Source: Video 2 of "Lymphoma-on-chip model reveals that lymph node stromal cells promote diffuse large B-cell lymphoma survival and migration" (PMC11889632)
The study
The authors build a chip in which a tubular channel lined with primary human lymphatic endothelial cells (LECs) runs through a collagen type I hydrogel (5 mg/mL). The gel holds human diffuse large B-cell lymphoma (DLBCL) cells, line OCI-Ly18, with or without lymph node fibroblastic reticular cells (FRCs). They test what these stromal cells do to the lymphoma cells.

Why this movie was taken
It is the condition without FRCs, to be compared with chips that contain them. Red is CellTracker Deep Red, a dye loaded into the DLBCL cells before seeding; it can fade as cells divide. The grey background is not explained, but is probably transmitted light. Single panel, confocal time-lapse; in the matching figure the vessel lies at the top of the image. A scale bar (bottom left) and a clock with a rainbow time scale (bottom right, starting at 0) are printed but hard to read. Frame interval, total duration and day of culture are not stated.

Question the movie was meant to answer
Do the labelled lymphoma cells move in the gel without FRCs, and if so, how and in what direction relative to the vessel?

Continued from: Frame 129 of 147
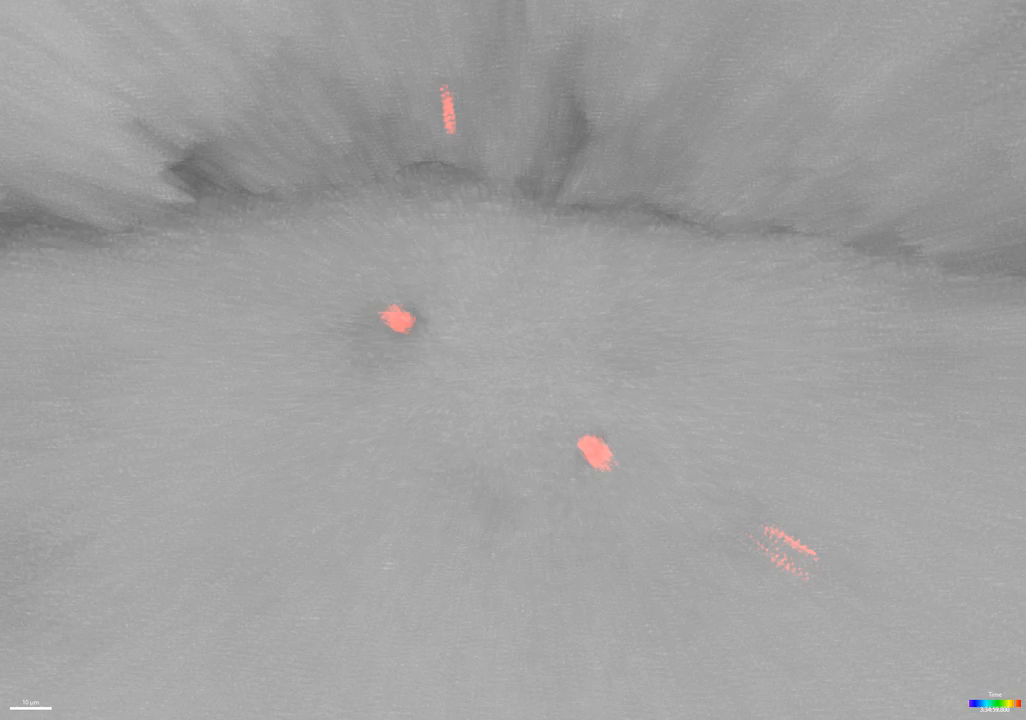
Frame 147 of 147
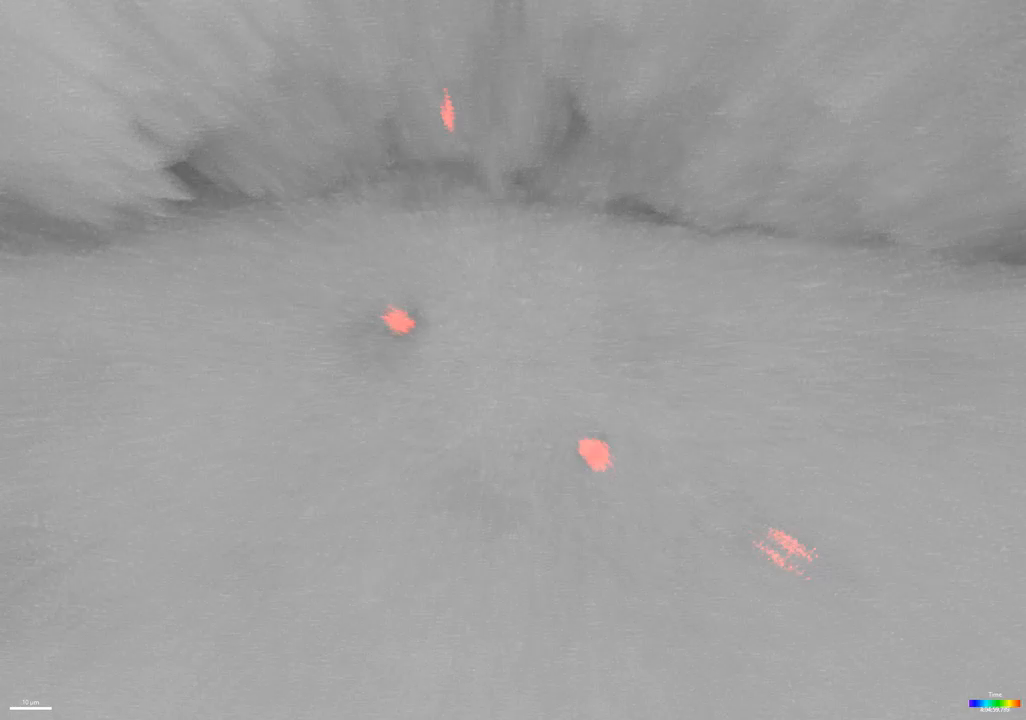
The lymphoma cells end the recording still parked in the collagen, at about four hours by the clock. Over this last half hour the two compact cells shift only about 0.5 µm, both slightly away from the vessel, and neither divides or loses its dye. The brightest cell looks a little blunter at the very end, but without any advance this is not polarisation. The deep cell's bands still fluctuate without separating.

After the abrupt opening change, these few cells show no sustained migration and no bias toward the vessel. LEC-derived cues, if present, were therefore not enough to mobilise them here. Tight pores, low contractility or missing FRC signals remain possible causes; only the FRC-containing chips can test the last.

At the vessel edge, the rounded arch dissolves into a broad, diffuse shadow while a neighbouring stretch of boundary darkens. This weakens my last suggestion of an LEC bulging or detaching, and varying depth or contrast is again at least as likely.

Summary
The chip models a lymph node niche reduced to a lymphatic endothelial tube, dense collagen and OCI-Ly18 lymphoma cells, without FRCs. In other work, DLBCL lines move through collagen by amoeboid, actomyosin-driven contraction [PMC6135800], and B cells average about 8 µm/min in mouse follicles [PMC9627044].

In the first five minutes the view changes too abruptly for crawling, so a depth or display change is likely; the FRC chip's movie opens with the same jump. From 40 minutes to just over four hours, the two compact cells end only about 3 µm from where they began, less than one cell diameter. The deep patchy cell and the dyed object beyond the wall move 3.5–4 µm. One shared drift plus a 2% convergence of all four reproduces these shifts to within about 0.5 µm, which points to the sample or gel moving rather than the cells. No cell visibly divides or sustains a protrusion. Confinement by tight pores, weak contractility or missing cues could each explain the arrest.

The vessel edge is the liveliest part. It settles 4–9 µm toward the gel in the first 35 minutes, and later a dark body on it shifts along the wall, reverses and widens. Endothelial reshaping cannot be separated from changing depth or contrast.

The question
The lymphoma cells show no detectable migration of their own and no bias toward the vessel. Their small net displacement runs along the wall or away from it, but the nearest cell's distance to the vessel edge is about the same at 40 minutes and at the end (roughly 27 µm). Frames 24, 51, 108 and 147 show this best; the jump after frame 1 should not be counted as movement.

The movie answers the question for these few cells over about four hours, but slow or rare migration, movement in depth and other chip regions remain untested. In the authors' movie with FRCs, one small dyed object wanders back and forth and travels about 28 µm in the last 90 minutes (0.3 µm/min), while an outer dyed object drifts only 2 µm. Displacement of that kind is absent here. One such object in one field is suggestive, but it does not prove that missing FRCs cause the arrest.

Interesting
1. Dyed objects across the field draw about 6% closer together between 5 minutes and the end, fastest early on, and outer objects in the FRC chip drift inward too. The sample probably recedes in a perspective view, though gel compaction is possible (moderate confidence that it is not crawling). Tracks in the authors' dye-only view also run inward, so uncorrected track lengths could overstate motility. Fixed beads in the gel would test this.

2. A dyed object lies beyond the apparent wall and shifts with the gel cells rather than drifting freely. It could be a lymphoma cell attached inside the vessel, or one in gel above or below the curved tube (low confidence in either). An LEC marker with 3D sections would place it.

3. Two dim cells from frame 1 that seem to vanish are still present in the dye-only view at five minutes, and the specks beside the nearest-wall cell are a separate, fainter dyed object. The two dim cells grow fainter over four hours without moving far, through bleaching, depth drift or dye loss. The compact cells' shrinking outlines here are partly a display effect: as the background brightens, the overlaid dye pales, and in the dye-only view the nearest-wall cell barely shrinks. Constant-setting z-stacks with a viability dye would separate these.

